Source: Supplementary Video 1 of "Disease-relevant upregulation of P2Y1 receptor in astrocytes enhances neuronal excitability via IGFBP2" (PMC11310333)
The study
The authors use adult male mice engineered to overexpress the P2Y1 receptor only in astrocytes (AstroP2Y1OE), and ask how this affects astrocytes, neurons and the signalling between them.

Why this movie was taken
It is the neuronal channel of a two-colour calcium recording; the astrocyte channel (GCaMP6f) is a separate movie. Viruses put the red calcium indicator jRGECO1a (brighter when calcium rises) into neurons. An acute 300 µm brain slice was imaged 3-4 weeks later by two-photon microscopy, in a single optical plane in the stratum radiatum of hippocampal CA1. Shown here in greyscale, one panel. The slice is probably from an AstroP2Y1OE mouse, but the caption does not say. Schaffer collateral fibres were stimulated electrically through an electrode about 250-300 µm from the field (40 Hz, 0.06 mA; in the matching figure, 2.5 s at about frames 101-108). Closed circles appear on screen during stimulation. 300 frames, 0.3 s apart; printed clock 0.0 to 89.7 s. Scale bar 20 µm.

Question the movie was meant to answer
Does the neuronal calcium signal change around the electrical stimulation, and if so when and where in the field?

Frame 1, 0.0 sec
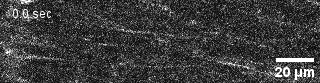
In CA1 stratum radiatum, Schaffer collateral axons from CA3 release glutamate onto the dendrites of CA1 pyramidal cells and local interneurons, while astrocyte processes surround many of these synapses. Spikes open voltage-gated calcium channels in axon terminals. In dendrites, strong synaptic drive admits calcium through NMDA receptors and voltage-gated channels, and pumps and exchangers then clear it. Neuronal jRGECO1a reports these rises as brightening, at a frame rate that blurs single spikes into a summed signal. The 40 Hz train should recruit many fibres together, testing how strongly neurons respond where astrocytes may carry extra P2Y1 receptor. Astrocyte calcium itself is not visible in this channel.

The neurons now appear to be at rest, with about 30 s to go before the expected stimulus. A few thin neurites running roughly parallel across the field stand just above the noise, and most of the neuropil is dim, as expected when calcium is low and the indicator mostly unbound. The neurites are probably stretches of dendrite or axon lying in the optical plane; their calibre alone does not settle which. Their brightness could reflect more indicator rather than more calcium, so a single frame cannot exclude spontaneous activity, including in the small bright spots near one edge.

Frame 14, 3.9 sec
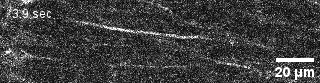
One neurite has fired spontaneously, about 26 s before the expected stimulus. Calcium rose along roughly 70 µm of it within a single 0.3 s frame: the process was at its resting level at 3.6 s and is now almost 90% brighter. Such a fast rise, similar at both ends, suggests an electrical event opening voltage-gated calcium channels all along the membrane. In a dendrite, that could be a back-propagating spike burst or a dendritic spike; an axon carrying a burst remains possible. Input at a single synapse would probably stay more local.

The surrounding neuropil does not rise beyond a few micrometres from the neurite, and only one thin parallel process about 20 µm away brightens slightly, close to the noise. This is therefore probably one cell's activity rather than a shared network event. A second, short process entering at the field's edge has already had its own brief rise at 1.5 s, while the first neurite was quiet. The slice's baseline thus includes spontaneous events in separate cells, against which the evoked response must be judged.

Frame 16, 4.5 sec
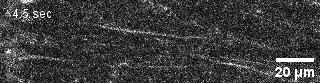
The active neurite is already clearing its calcium load, so its spontaneous event was brief. The jRGECO1a signal loses about half of its rise by 4.2 s and three quarters by 4.5 s, so recovery is slower than the one-frame rise but still fast. This fits a short burst or single dendritic spike after which the voltage-gated channels closed, with membrane pumps, sodium-calcium exchange and uptake into the endoplasmic reticulum probably removing the calcium. In mouse visual cortex, jRGECO1a itself takes about 0.4 s to lose half its signal after a stimulus ends (PMC4846379), so the indicator may set much of this fade and the true decline may be faster.

The fall is roughly even along the lit stretch, with no end clearly recovering first, as expected if the whole membrane was active together and clearance is similar along it. Neighbouring neurites show no clear follow-on rise, which supports activity confined to one cell.

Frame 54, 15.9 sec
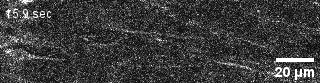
The neurons have stayed in sparse spontaneous activity, firing as individuals, with about 14 s still to go before the expected stimulus. The neurite that fired at 3.9 s was back near rest about 2 s later, then fired again at 10.8 s: calcium rose by more than half along its whole visible length within one frame and decayed over the next 2 s. The repeat, smaller than the first, probably reflects fewer spikes in a cell prone to occasional bursts.

The short process at the field's edge follows its own schedule, with brief rises at 6.0, 10.8 and 14.7 s after the one at 1.5 s. Such regular spacing suggests pacing by the cell itself or by a steady input. A third process, beyond the far end of the first, gains roughly 30% at 7.2 s and probably has weaker rises at 12.0 and 15.0 s. It does not brighten in the frames when the first neurite fires, so it probably belongs to another cell although the two are nearly in line. The neuropil average stays flat within about 2%, which rules against a large network burst.

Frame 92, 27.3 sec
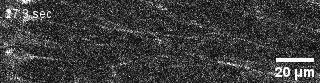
The neurons reach the last 3 s or so before the expected stimulus still firing sparsely and one at a time. The long central neurite fired a third lone event at 20.7 s, about a third above rest and mostly gone 0.3 s later, so it was weaker than those at 3.9 and 10.8 s and perhaps only a few spikes. The process at the field's edge rose again at 19.8 and 24.6 s, with a smaller rise at 25.8 s. It has repeated about every 4 to 5 s since the start, a rhythm that suggests a pacemaking cell or a regularly active input. A short neurite between the longer ones also flashed at 25.5 s, and the process beyond the first responder's far end had small rises near 19 and 21 s.

These events do not coincide, and the neuropil average stays flat within about 2%, so no network-wide calcium rise has occurred. Single spikes or subthreshold inputs could still lie below what jRGECO1a resolves here. There is no clear drift or dimming. A rise in many neurites and in the neuropil together, time-locked to the train, would thus stand out clearly from this baseline.

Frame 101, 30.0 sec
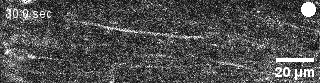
The train has just begun, and neurons across the whole field respond within the first frame. The neuropil between the neurites, flat for 30 s, brightens by about 37% at once and in every part of the field, which suggests calcium entering many unresolved boutons, spines and thin dendrites as Schaffer collaterals are recruited together. At 40 Hz, up to about a dozen pulses fit into one frame interval, so jRGECO1a reports a summed load. Two dark patches, probably unlabelled cell bodies, gain only about a third to a half as much, so simple stray light explains the rise poorly.

Against this background, calcium rises along about 65 µm of the central neurite that fired alone earlier, to nearly 80% above rest. That is no larger than its lone event at 3.9 s, so the train may drive this cell to a burst of ordinary size. A short neurite between the longer ones gains about as much in proportion, and one near the far edge gains about 45%. Spikes in stimulated axons, or glutamate-driven spikes in dendrites, could each explain them. A simultaneous rise this wide makes coincidence with spontaneous firing very unlikely.

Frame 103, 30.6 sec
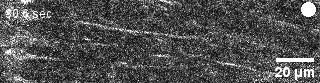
The response splits into a fast and a slow component as the train continues. The neuropil stays high across the whole field but has begun to sag, from about 37% above rest to about 31%, and the first responder, unchanged at 30.3 s, weakens by 30.6 s. The process near the far edge peaks at 30.3 s and then eases too. Spikes may be failing in some stimulated fibres, transmitter release may be depressing, or feedforward inhibition may be limiting dendritic calcium entry.

Other structures are still filling. A hazy patch at the field's edge and the process tapering from it brighten further by 30.6 s, and a few short stretches between the longer neurites become distinct, probably boutons or dendrite segments crossing the plane. Their slower rise fits calcium summing over successive 40 Hz pulses, larger volumes that take longer to load, or synapses that facilitate before driving their targets. The strongest changes remain uneven between neurites, superimposed on the shared rise.

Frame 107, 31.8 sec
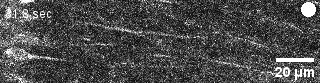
The neurons sag but do not recover as the stimulation continues. The neuropil falls to a trough about 20% above rest at 31.5 to 31.8 s, roughly half its first peak, and the first responder drops to about 45% above rest. Axon failure, transmitter depletion, calcium-channel inactivation or inhibition could each explain this. In other hippocampal slices the Schaffer collateral fibre volley holds at 10-20 Hz but quickly becomes depressed at 50-100 Hz (PMC3403227), so some spike failure at 40 Hz is plausible. The process beyond the first responder's far end holds a steady raised level.

At the field edge, the hazy patch roughly 10-15 µm across and the process tapering from it do the opposite and keep brightening, the patch by about 60% over rest. They are probably a cell body and its proximal dendrite, with a second hazy patch beside them perhaps another cell. A larger volume loads more slowly and goes on summing calcium even when each pulse delivers less. If this is a pyramidal soma, the roughly parallel neurites are more likely CA1 apical dendrites than axons, and calcium here may report postsynaptic firing.

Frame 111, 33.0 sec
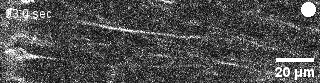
The first responder has fired again. Its calcium had fallen to about 45% above rest by 32.7 s, then rose within one 0.3 s frame along about 65 µm to about 85%, matching its lone event at 3.9 s. Such a fast, extended rise again suggests a burst of spikes, or a dendritic spike, reopening voltage-gated channels, so the lower level since 31.5 s was not a lasting failure to fire. The process near the far edge also climbs over the last two frames, so the burst may not be entirely private, though most neurites show no matching jump.

The stimulation appears to be continuing. A 2.5 s train should have ended by about 32.5 s, yet the marker is on and the neuropil has turned upward again, to about 25% above rest, instead of decaying. This burst is therefore better read as part of the evoked response than as an afterdischarge, although this neurite also fires unprompted.

The probable cell body and its tapering process go on accumulating calcium, the body now about 70% above rest. Individual neurites fire in bursts while their larger neighbour integrates.

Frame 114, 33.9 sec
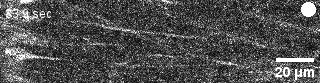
The first responder sheds part of the calcium from its 33.0 s burst but does not return to rest. About a third of its excess is lost by 33.3 s, then it hovers and at 33.9 s is still about half again as bright as before the train, whereas after its lone event at 3.9 s it was almost back to baseline in 0.9 s. Extrusion and uptake are therefore probably working against continuing entry, from further spikes or from synaptic depolarisation, with the raised neuropil around it adding some of the signal.

The neuropil keeps a plateau about 25% above rest, and short segments elsewhere stay visible, which supports ongoing stimulation well past the expected 2.5 s. The probable cell body creeps higher still, to nearly 80% above rest, and its tapering process also stays at or near its highest level. With less membrane per volume than a thin dendrite, a soma clears calcium slowly, so successive pulses can add up there even as the thin neurites hover.

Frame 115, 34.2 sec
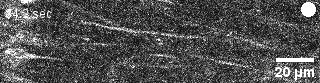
Two neurites gain calcium in the same frame, interrupting the first responder's recovery. Its fading line becomes continuous again over about 65 µm, and the nearly aligned process beyond its far end brightens with it. These two did not rise together in the first neurite's lone events before the train, so a shared drive from the stimulated fibres is likely, with spikes or dendritic depolarisation reopening voltage-gated channels. One joint rise could still be chance while both cells are active.

The event is not field-wide. The process near the far edge falls in the same frame, the neighbouring bright segment hardly changes, and the neuropil only edges up, to about 28% above rest. The field therefore seems to combine a steady shared load with bursts in individual cells that sometimes coincide.

The probable cell body holds its high level, with signal somewhat stronger around a dimmer middle. That fits jRGECO1a being excluded from a nucleus and supports its being a soma.

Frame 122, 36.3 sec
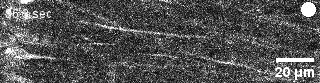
The neurons sustain and slowly rebuild their calcium rather than clearing it as they did after the spontaneous events. The neuropil climbs steadily from about 28% to 32% above rest, recovering most of what it lost in the first 2 s, so stimulated fibres or their targets have regained effectiveness. Recovery of axonal conduction, waning inhibition or accumulating residual calcium could each contribute. The marker is still on over 6 s after onset, and this sustained load agrees that stimulation is continuing.

The first responder rides on this level with separate bursts. It brightens at 35.1 s, dips at 36.0 s and rises again at 36.3 s, so repeated spiking is probably replenishing its calcium. The process beyond its far end weakens gradually over the same interval, which suggests separately timed firing. A fainter strand that meets the first responder at an angle on its soma side has been strengthening since the train began.

The probable soma has reached a plateau about 80% above rest, as if entry and removal now balance. A rim around a dimmer centre recurs, strengthening the case for a pyramidal cell and its apical dendrite.

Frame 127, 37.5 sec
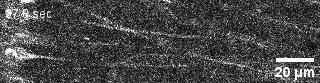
The stimulation has just ended, and the neurons respond to its loss within a frame or two. The neuropil stays about a third above rest until 37.2 s, slips at 37.5 s, the last moment with the marker, and has lost more than half of its rise by 37.8 s. Onset and offset thus both follow the marker, which lasted about 7.5 s, so the Schaffer collaterals were probably driven for that long rather than 2.5 s. A fall this prompt suggests that fresh calcium entry had been maintaining the shared signal.

The first responder, which burst again at 36.6 s and was still high at 37.2 s, drops by half over the same two frames. The short neurite between the longer ones loses even more. The process beyond the first responder's far end declines as well, though it can still be traced.

The probable soma is the exception. It remains at its peak, over 80% above rest, and its apical process is still bright. A larger volume with relatively little membrane should clear more slowly, and continued firing in that cell is possible.

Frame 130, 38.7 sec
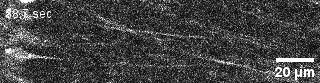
The neurons are clearing their calcium at different speeds now that stimulation has stopped. The neuropil falls to about 7% above rest by 38.7 s, roughly a fifth of its late level, which fits small boutons, spines and thin dendrites with much membrane for their volume. The first responder has lost about two thirds of the excess it carried at 37.2 s, then levels off between 38.1 and 38.7 s. A few further spikes, or pumps working through a larger accumulated load, could explain that pause. The process beyond its far end fades steadily.

The probable soma is beginning to recover. Its signal drops from over 80% above rest to about 65%, unevenly, with one bright spot and the base of its apical process persisting.

Near the soma side, two strands converge on the first responder. The fainter one loaded slowly during the train and keeps much of its signal, so it is probably a branch or a crossing dendrite with its own calcium, and some of the brightness where they meet belongs to it.

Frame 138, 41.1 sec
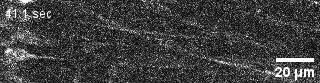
Most of the field is back near rest 3 to 4 s after stimulation ended. The neuropil is within about 2% of its baseline by 41.1 s. The first responder falls sharply between 38.7 and 39.0 s and then slowly, and now carries only about a tenth of its late-train excess, with no sharp new rise like the one at 33.0 s. Net removal by pumps and exchangers therefore exceeds entry throughout.

The slower structures lag behind. The crossing strand keeps over a third of its rise, which is why the line still looks strong where it meets the first responder. The probable soma recovers gradually, reaching about half of its rise at 41.1 s, while its apical process has lost about two thirds. Lower surface-to-volume, a heavier load or release from stores could slow it, and low-rate firing is possible.

The hazier patch beside the soma also fades, faster than the soma. It is possibly a second cell body just out of focus, which would place this edge near the pyramidal layer. The neighbouring bright segment changes little, so its signal is largely resting indicator and general bleaching does not explain these falls.

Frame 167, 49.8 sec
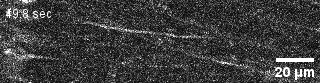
The first responder fires again, more than 12 s after stimulation ended. Its calcium had returned to rest, then jRGECO1a brightens by over 40% along about 65 µm between 49.5 and 49.8 s. The one-frame rise and long extent again suggest a spike burst or dendritic spike. Neither the neuropil nor the neighbouring neurites join in, so this resembles its lone events before the train: probably intrinsic or input-driven firing in an excitable cell, not a delayed population response. The fainter strand that crosses it at an angle, and may run on into the neighbouring bright segment, does not brighten, so the two are separate processes.

Other spontaneous activity has not come back. The process at the field's edge, which rose every 4 to 5 s before the train, shows no event in this whole interval, and the one beyond the first responder's far end is also quieter than before. A long afterhyperpolarisation, depressed excitatory input or an inhibitory signal left by the train could explain the silence, but nothing here separates these.

The probable soma continues its slow recovery and is now about a fifth above rest, which fits slow net calcium removal.

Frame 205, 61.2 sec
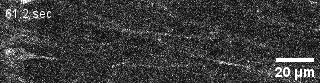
Spontaneous firing is returning to the field one cell at a time. The first responder loses most of its 49.8 s rise by 50.1 s and is near rest by about 52 s, then fires alone again at 58.2 s, when calcium jumps by about 40% along its length in one frame and decays over the next second or two. Lone events in this cell are thus still cleared quickly, and the trace near 59.4 s is only the tail of this one. The process at the field's edge fires at 56.7 to 57.0 s, its first event since the train and roughly 19 s after stimulation ended. Whatever silenced it therefore wore off only slowly, as a slow afterhyperpolarisation or a synaptic depression might.

As the first responder fades, the crossing strand can be followed again at 51.6 s, running toward the neighbouring bright segment, which supports two separate processes, perhaps from different cells.

The probable soma has nearly recovered, at some 10 to 15% above its starting level. The small remainder could be slow calcium removal, but the slice has moved by about 0.2 µm since the start, which could shift the rim's apparent brightness. No shared calcium rise appears.

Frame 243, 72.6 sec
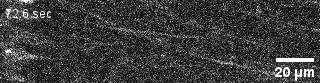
The neurons remain at a low, sparse level of activity, with no shared calcium rise some 24 to 35 s after stimulation ended. The first responder stays at rest throughout, its longest quiet stretch since the 49.8 s event. It looks a little more continuous at 72.6 s, but its brightness is no higher than the ordinary fluctuation, so no event needs to be invoked.

The one clear event is in the process at the field's edge, which rises at 65.7 s as strongly as before the train. Its calcium entry per event has therefore not weakened. About 9 s have passed since its previous event, compared with 4 to 5 s before stimulation, so it may have come back at a slower pace, though one interval is thin evidence.

The crossing strand shows again at 65.1 s, ending near a small bright spot that recurs from 61.2 to 66.9 s. Its persistence suggests an indicator-rich swelling or branch point rather than a brief synaptic calcium rise. The probable soma keeps its bright spot and the neighbouring segment stays strong, which fits resting indicator rather than a lingering evoked response.

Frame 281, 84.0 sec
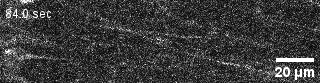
The neurons stay near baseline some 35 to 46 s after stimulation ended, with no shared calcium rise and no late wave. The first responder has not fired since 58.2 s and stays within its noise in every frame here, so calcium entry and removal look balanced in it.

The process at the field's edge is the exception, with rises at 74.7 and 82.8 s. With those at 57.0 and 65.7 s this makes a fairly regular series about 8 to 9 s apart, roughly twice its interval before the train. The cell has thus recovered its rhythm but not its rate. A lasting change in intrinsic excitability or in the input that paces it would explain this, whether caused by the train or by spontaneous drift of the slice; one recording cannot tell these apart. The process beyond the first responder's far end, which flickered repeatedly before the train, shows no clear event.

The probable soma's apical process keeps a steady signal that neither peaks nor decays, as expected of resting indicator. The neighbouring segment also persists, so general bleaching remains modest.

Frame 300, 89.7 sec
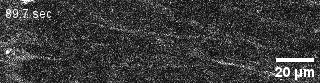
The neurons end the recording close to their pre-stimulus state, with no shared calcium rise about 52 s after stimulation ended. The neuropil is within about 2% of its starting level and the first responder stays at rest, so calcium entry and extrusion look balanced. The crossing strand shows again at 87.0 s, meeting the same small bright spot as before, which fits a stable, indicator-rich structure. The probable soma, its apical process and the neighbouring segment persist at near-baseline brightness, so their signal is mostly resting indicator.

Overall, neuronal calcium rose across the whole field in the first frame of stimulation, sagged over about 1.5 s, rebuilt while the marker stayed on, and fell within a second or two of its end. Single neurites added bursts on top, and a probable soma filled and emptied more slowly. The first responder also fired alone three times before and twice after, so the evoked response is better identified by the shared rise than by that neurite. The edge process lost its 4 to 5 s rhythm for about 19 s and resumed more slowly. This single channel cannot show whether astrocytic P2Y1 receptor shaped any of this; that needs control slices.

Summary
In stratum radiatum, Schaffer collateral spikes release glutamate onto CA1 dendrites. Depolarisation then admits calcium through voltage-gated channels and NMDA receptors, and pumps and exchangers remove it. Here jRGECO1a reports a sparse baseline of separate cells: one long neurite fires alone at 3.9, 10.8 and 20.7 s, and a process at the field's edge rises every 4 to 5 s. At 30.0 s, as the stimulation marker appears, the neuropil across the whole field brightens by about 37% in one frame, and the long neurite by nearly 80%. The neuropil sags to about 20% above rest by 31.8 s, rebuilds to a third by 36.6 s, and loses more than half of its rise by 37.8 s, just after the marker ends. The long neurite adds bursts, notably at 33.0 and 34.2 s. A probable soma fills over several seconds to over 80% above rest and needs about 4 s to lose half. Lone firing resumes at 49.8 and 58.2 s. By 89.7 s the field is close to its starting state, and bleaching is slight.

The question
Yes. Neuronal calcium rises throughout the field in the first 0.3 s frame of stimulation and stays raised for about 7.5 s, as long as the marker, so the drive probably lasted that long rather than 2.5 s. Most of the field returns to near rest 3 to 4 s later; the probable soma takes longer. The shared neuropil rise is widespread, while the strongest changes are in individual neurites and the cell bodies at one edge. In the companion astrocyte movie, GCaMP6f starts to rise about 1 s after neuronal onset, peaks near 32 s and declines while stimulation continues. Inside the astrocyte's outline the neuronal signal rises at once and falls promptly at the end, so leakage between channels does not explain it. One trial, display-scaled brightness and the lack of a control slice limit certainty, and no P2Y1 effect can be inferred.

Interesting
First, the edge process rises six times at 3.9 to 5.1 s intervals before the train, is silent for about 19 s afterwards, then returns at 57.0, 65.7, 74.7 and 82.8 s, about half as often. The timing is clear; the cause is not. A slow afterhyperpolarisation, synaptic depression or an astrocyte-derived inhibitor such as adenosine could contribute. Unstimulated recordings would exclude drift, then adenosine A1 block and patch recording would separate these.

Second, the neuropil response sags and then rebuilds during constant stimulation. The sag begins by 30.6 s, before the astrocyte rise, so astrocytes probably do not start it, though they could shape the rebuilding. Fibre failure, release depression or feedforward inhibition are likelier. Recording the fibre volley, then blocking glutamate and GABA-A receptors, would test this.

Third, the probable soma and a crossing strand load and clear more slowly than the neuropil. Geometry, store release or continued firing could explain it. Confidence is moderate, because the slice shifts by about 0.35 µm around stimulation. A calcium-insensitive marker, then store depletion, would test it.

